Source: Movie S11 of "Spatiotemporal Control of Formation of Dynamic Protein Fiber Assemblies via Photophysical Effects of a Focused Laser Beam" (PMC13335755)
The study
The authors focus a near-infrared (1064 nm) continuous laser at the air/solution interface of droplets of purified porcine brain tubulin, with or without the motor protein kinesin and ATP, and image what happens. There are no cells.

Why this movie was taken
It belongs to the patterning experiment, in which the beam is scanned at the top surface of a droplet along two parallel lines, each 25 µm long and 25 µm apart. The solution contains 20 µM unlabelled tubulin, GTP and 150 nM GFP-fused kinesin (K560-GFP); this movie should be the condition without ATP. Single panel, confocal fluorescence: green is GFP-kinesin, not tubulin. The clock, read as min:s, runs from -00:30 to 07:38, about 4.4 s per frame; laser on at 0. The figure legend gives laser off at 300 s, the methods give 210 s of scanning. No scale bar is visible in the two frames checked. Unsure: the caption gives only the movie number; the channel and condition are inferred from the text and the green image.

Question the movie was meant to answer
How is the GFP-kinesin signal distributed over time before, during and after two-line laser scanning without ATP?

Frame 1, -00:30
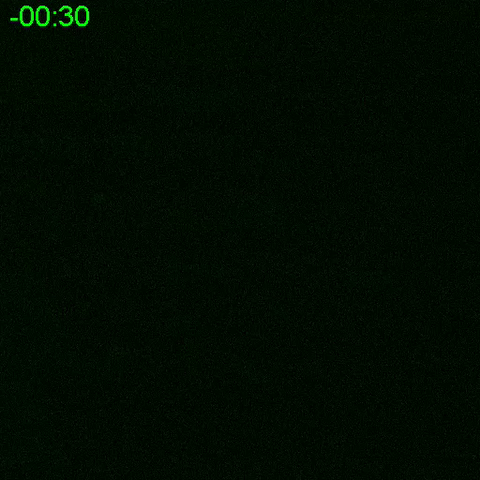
The droplet holds kinesin and its track protein in dispersed form, with no sign yet of an assembled structure. Tubulin, an αβ-dimer, binds GTP and can polymerise into microtubules. At 20 µM assembly is possible, but nucleation is slow, especially without warming. K560 is a truncated kinesin-1 that normally forms a two-headed motor, and it uses ATP to step along microtubules, generally toward the plus end. Without ATP, kinesin heads are known to hold microtubules tightly, so here the motor should act mainly as a bound marker, and perhaps a crosslinker, rather than a walker. GTP can fuel kinesin weakly, so some slow stepping cannot be excluded.

The experiment asks whether scanning two lines at the air/solution interface gathers these proteins locally. The laser could do this by optical force, by heating that favours polymerisation and drives flow, or by both. Because only kinesin is labelled, tubulin or microtubules can be inferred only indirectly.

Thirty seconds before the laser starts, GFP-kinesin gives a very faint signal with no lines, filaments or clear clusters, as expected for 150 nM motor spread through solution. The patchiness after brightening is at noise level. Sparse or short microtubules carrying little kinesin could still escape detection.

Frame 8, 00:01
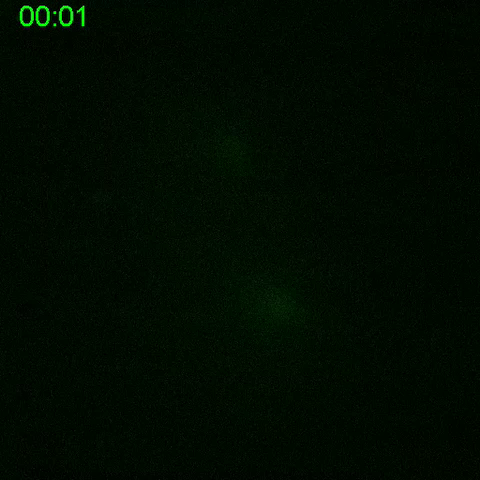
GFP-kinesin signal rises locally as soon as the laser starts. The solution stays featureless through 4 s before onset, yet by 1 s after it two soft-edged patches and a fainter haze around them stand above the noise. The timing ties the change to the beam rather than to slow spontaneous assembly.

If the signal reports protein, motor is already collecting near the irradiated interface. A protein this size probably diffuses several micrometres in a second, and optical force or heat-driven surface flow could add to the supply. Kinesin stepping is unlikely to matter on this timescale. Microtubule nucleation from 20 µM tubulin normally has a lag of minutes, shorter when warmed, so these diffuse patches need not contain filaments, and none is resolved.

Two spots instead of two full lines may mean that gathering has only begun. Alternatively, the laser itself may add light, by weak two-photon excitation of GFP or leakage; persistence after laser-off would argue against that.

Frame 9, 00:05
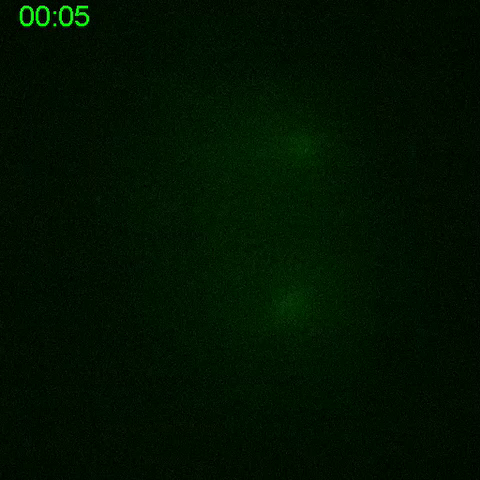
GFP-kinesin signal now rises across the whole region around the scanned lines, while the two brightest spots do not stay where they formed. The haze is broader and stronger than 4 s ago, but the upper spot has shifted by over a third of the spacing between the spots and the lower one only slightly, leaving no distinct patch behind.

This corrects my earlier reading: the spots probably mark where the moving beam was as each line was imaged, not two sites of stable gathering. Light excited by the beam, or protein trapped only briefly, would behave this way. If each spot lies on one line, their separation would be about 25 µm.

The haze is the better candidate for real enrichment, with kinesin, alone or bound to tubulin assemblies, perhaps carried in by heat-driven flow. Warming usually dims GFP, so heat alone is an unlikely cause, but an interface shift relative to the focal plane could contribute. No filaments are resolved.

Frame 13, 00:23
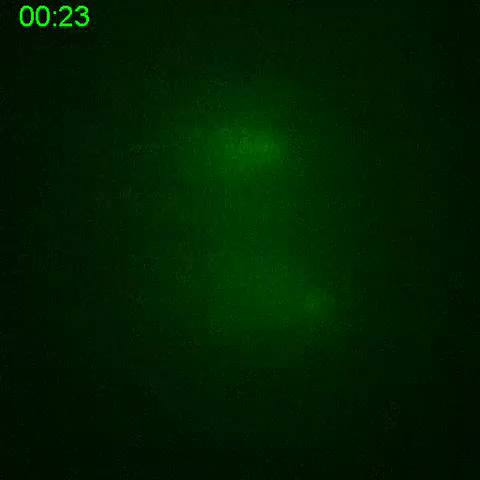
GFP-kinesin signal keeps building around both scanned lines over these 18 s, and it stays high where the beam is not. The haze between the lines roughly doubles, fairly steadily, which argues against direct laser excitation as its main source. Kinesin is probably accumulating near the interface, although a shifting focal plane is not excluded.

The brightest spots travel along two parallel tracks, one way and then back, with no net drift. Their excursion is nearly as long as the tracks are far apart, which fits two 25 µm lines and supports the reading that they mark the beam.

A motor this size should diffuse across 25 µm in several seconds, so unanchored protein would blur into one cloud like this. Keeping it enriched would need continued delivery by flow or optical force, or binding to tubulin assemblies. GFP shows no filament. However, a transmitted-light recording that appears to be the same scan (Movie S10, whose beam spots match these) shows the first fine lines, probably microtubules, emerging along both tracks at 00:23. The haze was there before any filament could be seen, so early gathering need not depend on visible microtubules.

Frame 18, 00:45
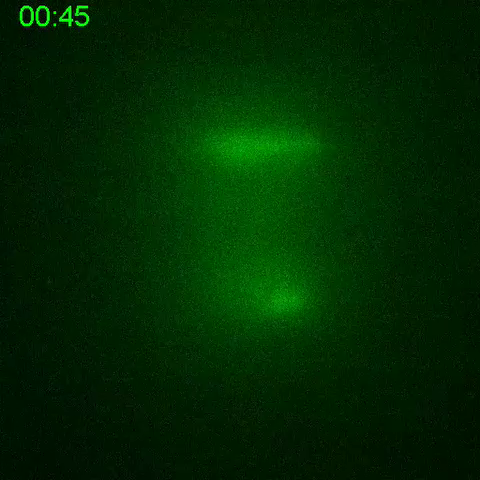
GFP-kinesin continues to accumulate around both scanned lines over these 22 s, and the enrichment begins to take on the shape of the scan. The haze between the lines brightens further, and by 00:45 the upper line carries a band about 20 µm long, if the lines are 25 µm apart. The lower line shows mainly a compact patch. The long band is not yet proof of a stable deposit, because the upper signal was a short patch 4 s earlier and its shape still changes with each pass.

The moving spots also grow brighter on average. If the beam only excited GFP at constant power, that growth would itself require more motor under it, so local enrichment is now better supported, though a focal shift remains possible. Flow or optical force probably keeps delivering protein faster than diffusion disperses it.

Microtubules are probably now present to hold some of it. In the companion transmitted-light recording, filaments cross both tracks clearly by 00:27 and fringe them densely by 00:45. GFP-kinesin does not trace those filaments, so the bound fraction is unknown.

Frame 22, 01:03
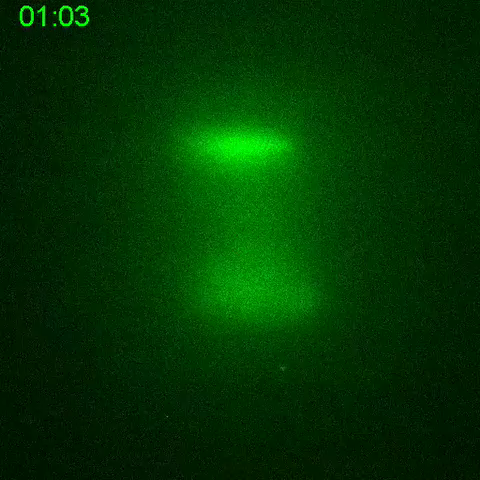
GFP-kinesin is now held as an elongated band along the upper line rather than only under the passing beam. The band persists at every time point over these 18 s and is markedly brighter by 01:03, about 16–18 µm long and 5 µm wide if the lines are 25 µm apart. This answers my earlier doubt about its stability on this timescale, although its brightest part still shifts along the line, so the beam continues to shape it.

Free motor would probably diffuse out of so narrow a band within about a second. Either the beam restores it faster than that, or kinesin is bound to larger, slower assemblies, such as microtubules gripped tightly without ATP. In the companion transmitted-light recording, filaments now fan out from both lines and look densest along the lower one, yet motor is brighter along the upper. Visible filament density alone therefore does not set where GFP-kinesin collects.

Along the lower line, the compact patch gives way to a broader cloud, roughly 20 µm long and spread toward the gap. It brightens too, but stays dimmer than the upper band. Weaker trapping or inward flow could cause this asymmetry, as could a tilted interface leaving that line out of focus.

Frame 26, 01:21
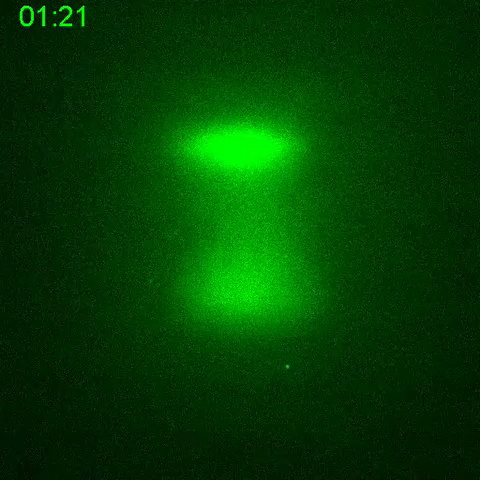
GFP-kinesin now builds into a dense central body along the upper line, and the passing beam shapes it less. The band brightens markedly, most clearly by 01:12, and thickens from about 5 to 7 µm (assuming lines 25 µm apart). Its core reaches display saturation, which hides any further rise and may exaggerate the thickening. The brightest part stays near mid-line while only the tips lengthen toward one end and then the other. Local accumulation therefore seems to outweigh direct excitation or brief trapping.

The lower cloud and the bridge between the lines also brighten, so the lower line is gathering motor too, but its peak still shifts along the line, as expected if protein there is held less firmly.

The companion transmitted-light recording shows filaments, probably microtubules, radiating well beyond both lines by 01:21. GFP-kinesin stays in the scanned core and does not outline them. Some motor may be gripped by the dense mesh there, but the beam's own gathering must still be important.

A bright particle beyond the lower line, probably a small aggregate, drifts about 2.5 µm away from the pattern between 01:07 and 01:21. One particle cannot map the flow, but it shows no steady inward stream at that spot.

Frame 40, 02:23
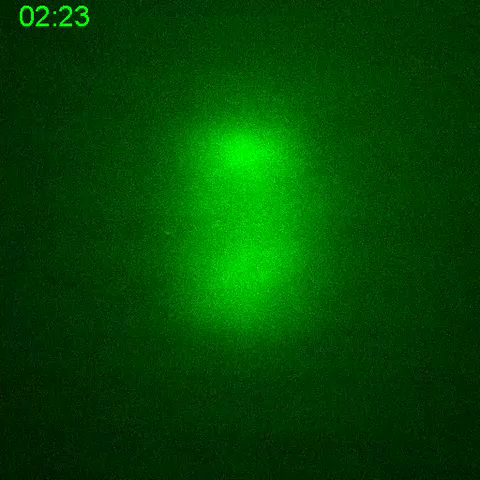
GFP-kinesin stops being concentrated mainly along the upper line and forms one broad column joining both lines, although by either reported off-time the laser should still be on. The gap fills first, brightening by about a fifth until 01:47, while the upper band thickens and rounds. The upper band's saturated core then shrinks sharply between 01:52 and 02:00 and is nearly gone by 02:23. The lower line dims as well and its peak moves roughly 5 µm inward (with lines 25 µm apart), while the gap stays almost level.

Because the gap does not gain while the lines fade, a sideways transfer of motor into it is not shown. Motor may be leaving for deeper solution or bleaching, but an optical cause is also likely. In the companion transmitted-light recording a dark body grows over the upper line and the gap during this interval. Dense protein or a distorted interface there could scatter or defocus GFP light. The particle beyond the lower line, still drifting outward, fades at about the time the core shrinks, which also fits a focal shift.

Filaments still radiate from both lines in that recording, so the microtubules have not merged as the motor signal has.

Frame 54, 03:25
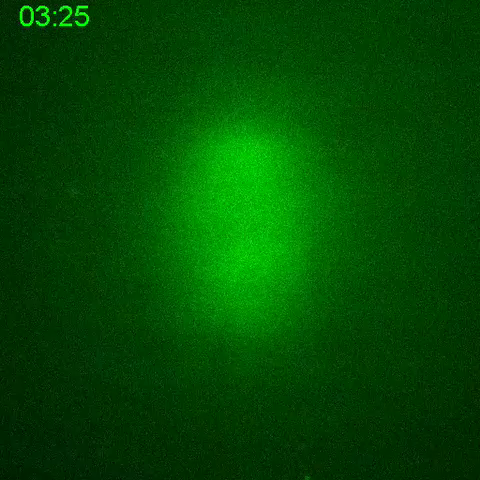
GFP-kinesin stops being sorted into two lines and settles into one oval cloud, although by both reported off-times (210 s and 300 s) the laser is still on. The upper peak fades gradually, faster from about 02:54, and the weaker lower peak flattens too. Each loses about a quarter of its excess, whereas the gap first rises slightly and then ends about a tenth lower. The outline keeps its length, roughly 33 µm with lines 25 µm apart, while its sides soften.

Loss of pattern without dispersal suggests that supply and escape are nearly balanced across the whole region. Freely diffusing motor would probably leave a cloud this size within seconds, so flow or optical force must keep delivering it, or slower tubulin–kinesin assemblies must retain it.

The microtubules do not lose the pattern in the same way: in the companion transmitted-light recording, filaments still fan out from both lines. The dark body over the upper line and gap deepens there, so GFP light from the upper line may be blurred or blocked. Bleaching or a drifting focus could contribute as well.

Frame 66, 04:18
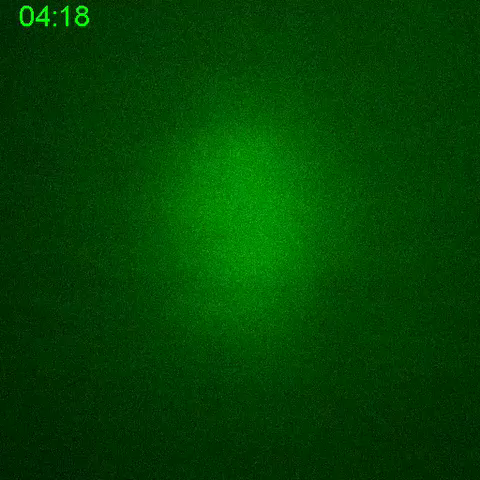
GFP-kinesin gradually loses its enrichment but does not disperse. Its central signal falls by roughly a quarter to a third, with an early drop between 03:25 and 03:34 and slower, uneven dimming afterwards. Signal over the two lines fades a little more than the centre, by nearly two fifths at both ends, so the last traces of two peaks merge into one central maximum. The oval widens only slightly.

The methods' off-time, 03:30, falls within the early drop, but the beam probably did not stop then. In the companion transmitted-light recording, the dark body over the scanned area does not relax at 03:30. It goes on darkening, and filaments still radiate from both lines. The cloud's survival is therefore no evidence for passive retention, since delivery is probably continuing.

The surrounding signal hardly dims, so uniform bleaching alone fits poorly, although bleaching of retained motor could contribute. Weaker delivery, escape into deeper solution or blocking of GFP light by the darkening body could each explain the decline.

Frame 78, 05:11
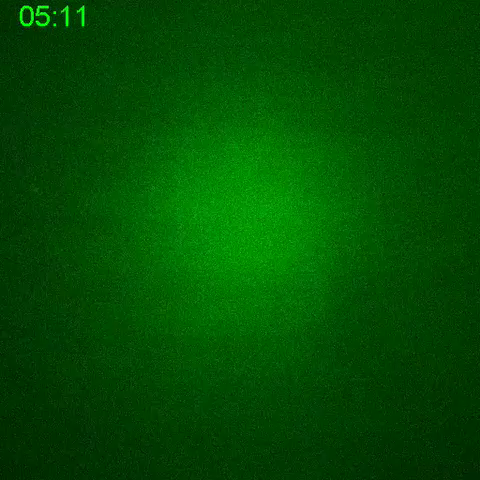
GFP-kinesin holds an enriched cloud until about 04:58, creeping up slightly rather than declining, then brightens and abruptly spreads. The centre peaks at 05:07, about 15% higher in excess than at 04:58. By 05:11 it has dimmed again while the sides have brightened, turning the upright oval into a broader, rounder cloud: its width grows from about 24 to 30 µm while its length hardly changes.

This sequence brackets the legend's off-time of 05:00. The companion transmitted-light recording agrees: its dark body over the scanned area is still present at 04:58 and gone by 05:03, while the filaments radiating from both lines remain. Delivery or confinement by the beam probably held the cloud until then, and motor now escapes outward. Bleaching alone would not brighten the flanks.

The brief rise may come partly from that clearing, if a dense or distorted surface no longer scatters or defocuses GFP light. GFP brightening as the solution cools is another possibility. Freely diffusing motor should probably have flattened more by now, so binding to microtubules or smaller assemblies may be slowing it.

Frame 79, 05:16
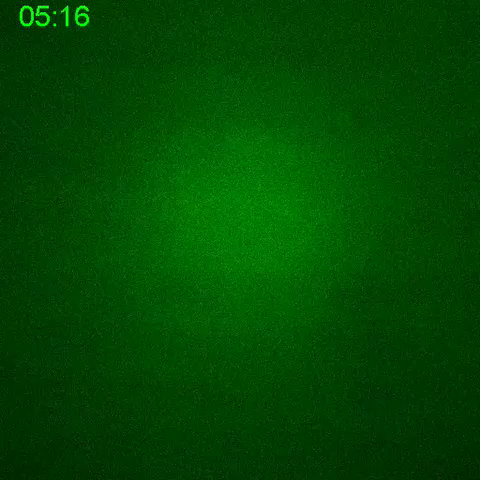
GFP-kinesin keeps dispersing now that, by the legend's timing, the laser is off. The cloud's centre loses roughly a quarter of its excess over the surroundings in about 4 s, and the flanks lose about a fifth, so the remaining enrichment becomes slightly flatter. The side toward the lower line fades somewhat more than the side toward the upper.

Dimming of the whole cloud, quickest at its centre, fits outward escape combined with loss from this plane, and bleaching should not speed up at this moment. Cooling should raise GFP brightness, so it cannot explain the loss.

The microtubules are not leaving with the motor: in the companion transmitted-light recording, filaments still fan out from both lines. Most of the enriched motor therefore appears mobile and was probably held by the beam rather than locked onto those filaments. That is notable, because kinesin-1 without ATP is expected to stay attached (PMC6610617). The loss is still probably slower than expected for free K560 in a cloud this size, so part of it may be bound for a time or resupplied from deeper in the droplet. GFP itself shows no line or filament.

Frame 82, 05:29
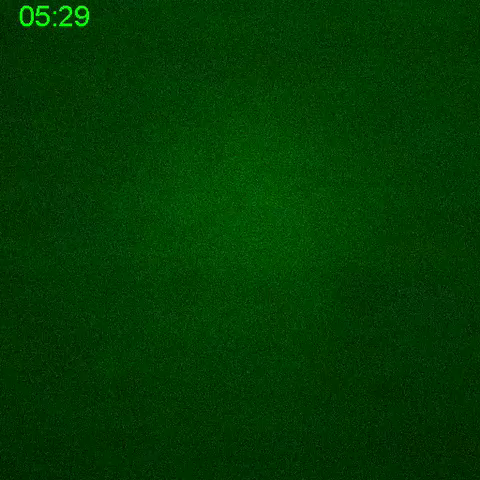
GFP-kinesin continues to disperse, and by 05:29 only a faint, broad rise remains where the dense cloud had been. Its central excess over the surroundings falls steadily, by somewhat more than half in 13 s, and the centre of the cloud hardly moves. Spreading in all directions therefore fits better than a single stream carrying motor away.

The flanks lose about half as well instead of gaining, and the outer field dims too, so motor is probably also escaping downward, out of the confocal slice and into the droplet. Bleaching or defocus could add to this loss.

Halving in roughly ten seconds is slower than I would expect for free K560. It is also slower than in the sister recording that appears to contain ATP (Movie S13), where nearly nine tenths of the excess goes in the first 13 s after scanning. Motor that unbinds poorly without ATP could cause this difference, but it rests on one recording each. No line, filament or compact residue emerges in GFP, although filaments remain along both lines in transmitted light. Those microtubules evidently carry too little GFP-kinesin to stand out here.

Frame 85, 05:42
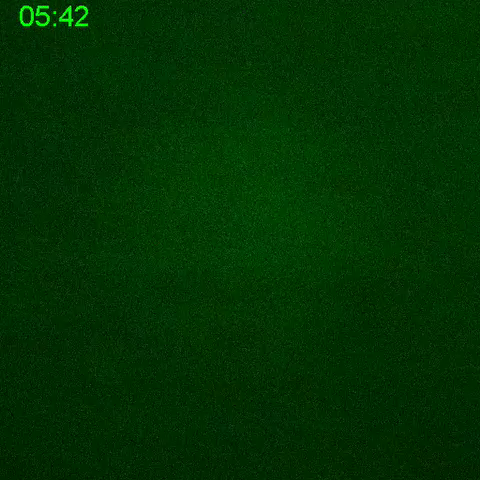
GFP-kinesin continues to even out into the droplet, leaving at 05:42 only a shallow, broad rise between the two scanned lines, leaning toward the upper one. Its central excess over the surroundings falls by about two fifths over these 13 s, more than half of that in the first 4 s. The part near the lower line fades most.

The outer field also dims, by about a tenth, so motor spreading sideways within this plane cannot explain all of the loss. Escape deeper into the droplet is probably part of it, with bleaching or a focal shift as possible contributors.

A slowing tail need not mean binding: as a cloud widens, its gradients flatten and free diffusion alone thins it more slowly. Binding to microtubules remains possible but unnecessary for the shape of the decay. GFP shows no line, filament or residual spot along either scanned track, even though the companion transmitted-light recording still shows filaments fanning from both. The beam therefore seems to have sustained most of the motor enrichment, while the microtubules it helped to form outlast it with little visible label.

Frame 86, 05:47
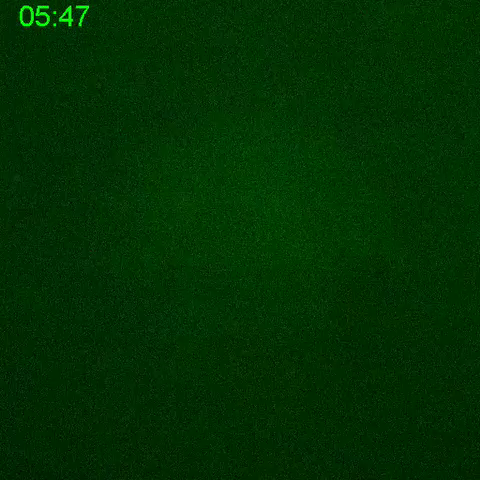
GFP-kinesin goes on fading slowly over these 4 s. The centre of the shallow rise loses roughly another tenth of its excess, and the surrounding field dims by a few per cent, with no change of shape. A single interval this short is only just informative, but it continues the trend.

The persistence of this faint rise about 47 s after the legend's off-time tells us that the last of the enrichment decays slowly. That is compatible with free motor whose gradients have become too gentle to drive fast net spreading, especially if motor that moved deeper earlier now partly resupplies this plane. A small fraction bound to microtubules would look similar, and one interval cannot separate these. Uneven illumination of the field could also contribute to so weak a rise; the field before the laser showed none, but it was too dark to rule this out.

The rise has no line, filament or spot within it, so GFP gives no picture of kinesin gripping the filaments that the companion transmitted-light recording still shows along both tracks.

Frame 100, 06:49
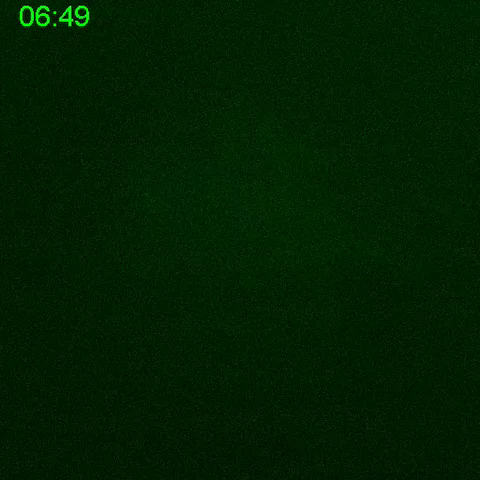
GFP-kinesin dims across the whole field over these 62 s, by about a third in the surroundings, and the shallow rise between the two scanned lines loses about half its excess. It is still just detectable at 06:49, almost two minutes after the legend's off-time. The decline is gradual and quicker before about 06:18, and the rise hardly widens or moves.

Sideways spreading should flatten the centre without darkening the surroundings. A shared loss is therefore likely: continued escape deeper into the droplet, bleaching, or the interface drifting out of the confocal slice. The movie cannot separate these.

My earlier view that free diffusion alone could explain the tail now looks weaker, because unbound K560 should probably have erased a rise this narrow by now. The companion transmitted-light recording offers a candidate anchor: filaments, probably microtubules, still cover the two lines and much of the field at 06:49. A small fraction of motor may be bound to them, or adsorbed at the interface, though uneven illumination could mimic so faint a rise. In GFP the remnant does not preserve the scanned pattern.

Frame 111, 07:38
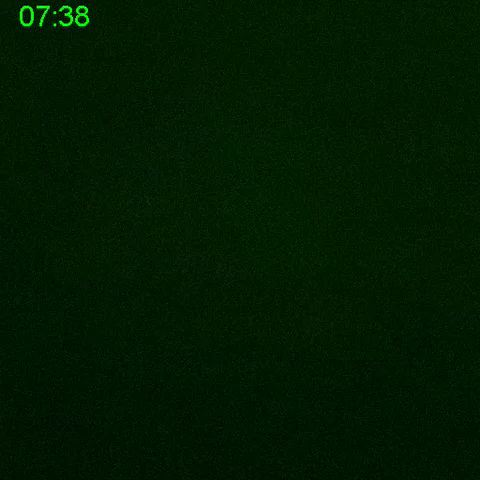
GFP-kinesin keeps fading slowly over these 49 s. The surrounding field dims by about a sixth, spread over the interval, and the shallow rise between the two scanned lines loses roughly a further third. It is barely separable from the surroundings by 07:38, over two and a half minutes after the legend's off-time. Because the rise seems to fade more than the surroundings, fixed uneven illumination alone does not explain it, although the field's dimmer side beyond the lower line could reflect uneven illumination or a tilted interface.

The last motor was probably held only temporarily, by binding to microtubules or at the interface, with bleaching and focal drift also possible. The whole field still ends more than twice as bright as before the laser, so some motor may remain spread through it.

Across the movie, kinesin gathers during scanning, briefly follows the lines, merges into one cloud and disperses after about 05:00. No lasting two-line motor pattern remains. The microtubules behave differently: in the companion transmitted-light recording, filaments along both lines are still there at 07:38. Without ATP, the scan leaves a filament pattern with too little GFP-kinesin to reveal it.

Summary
Kinesin-1 (K560) grips microtubules tightly without ATP, so GFP-kinesin here should mark where motor collects rather than step along tracks. It starts dispersed (-00:30) and gathers within about 1 s of laser onset. Spots then sweep along two tracks, following the beam, while a haze builds around and between them. By 00:45–01:21 motor forms a dense band along the upper line and a weaker cloud along the lower. The gap fills until 01:47; from about 01:52 the upper band shrinks, and by 03:25 the two lines have merged into one oval cloud. This cloud dims, brightens briefly to a peak at 05:07, then spreads and falls by more than half between 05:16 and 05:29. Only a barely detectable rise remains at 07:38. A transmitted-light recording that appears to be the same scan (Movie S10) adds what GFP cannot show: filaments, probably microtubules, appear along both lines at 00:23–00:27, radiate outward and are still there at 07:38. Flow or optical force probably supplied most of the motor, since it left while the filaments stayed.

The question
The movie answers this for the motor. Before scanning, GFP-kinesin is even and very faint (-00:30). During scanning it becomes enriched along both lines, unequally (00:45, 01:21), then merges into one central cloud while the laser is still on (02:23, 03:25). Afterwards it disperses without leaving two lines (05:11, 05:29, 07:38). The laser probably went off at about 05:00, as the legend says: the spread starts then, and a dark body over the scanned area in Movie S10 clears between 04:58 and 05:03. The cause of the merging is not settled, because scattering, focal drift, saturation and bleaching affect the signal. The no-ATP condition is inferred. In the sister recordings that appear to contain ATP (Movies S12 and S13), filaments are drawn together and GFP marks a curved bundle, neither of which is seen here.

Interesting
1. The motor's two-line pattern merges during scanning (01:43–03:25) while the filaments in Movie S10 still fan from both lines. Motor may escape deeper, or the dark body growing over the upper line may hide its signal. I am sure of the difference but not its cause. Z-stacks, tracer beads and labelled tubulin would test this.

2. Kinesin brightens briefly between 05:03 and 05:07, just as the dark body clears. Less scattering, an interface relaxing toward focus, or GFP recovering as it cools could each explain it. I have low confidence in any one. Faster imaging with a temperature-insensitive reference dye and interface tracking would separate these.

3. Motor disperses more slowly here than in the recording that appears to contain ATP: 13 s after the peak about 45% of the excess remains, against about 13% there, 13 s after its last scanning frame. Tight binding without ATP could slow it, since ATP is known to release kinesin-1 from microtubules (PMC6610617). With one recording each, and display saturation in the other, I am only moderately confident. Repeats and photobleaching recovery would test it. The field here also ends more than twice as bright as it began, perhaps because motor remains on the filaments or near the surface.

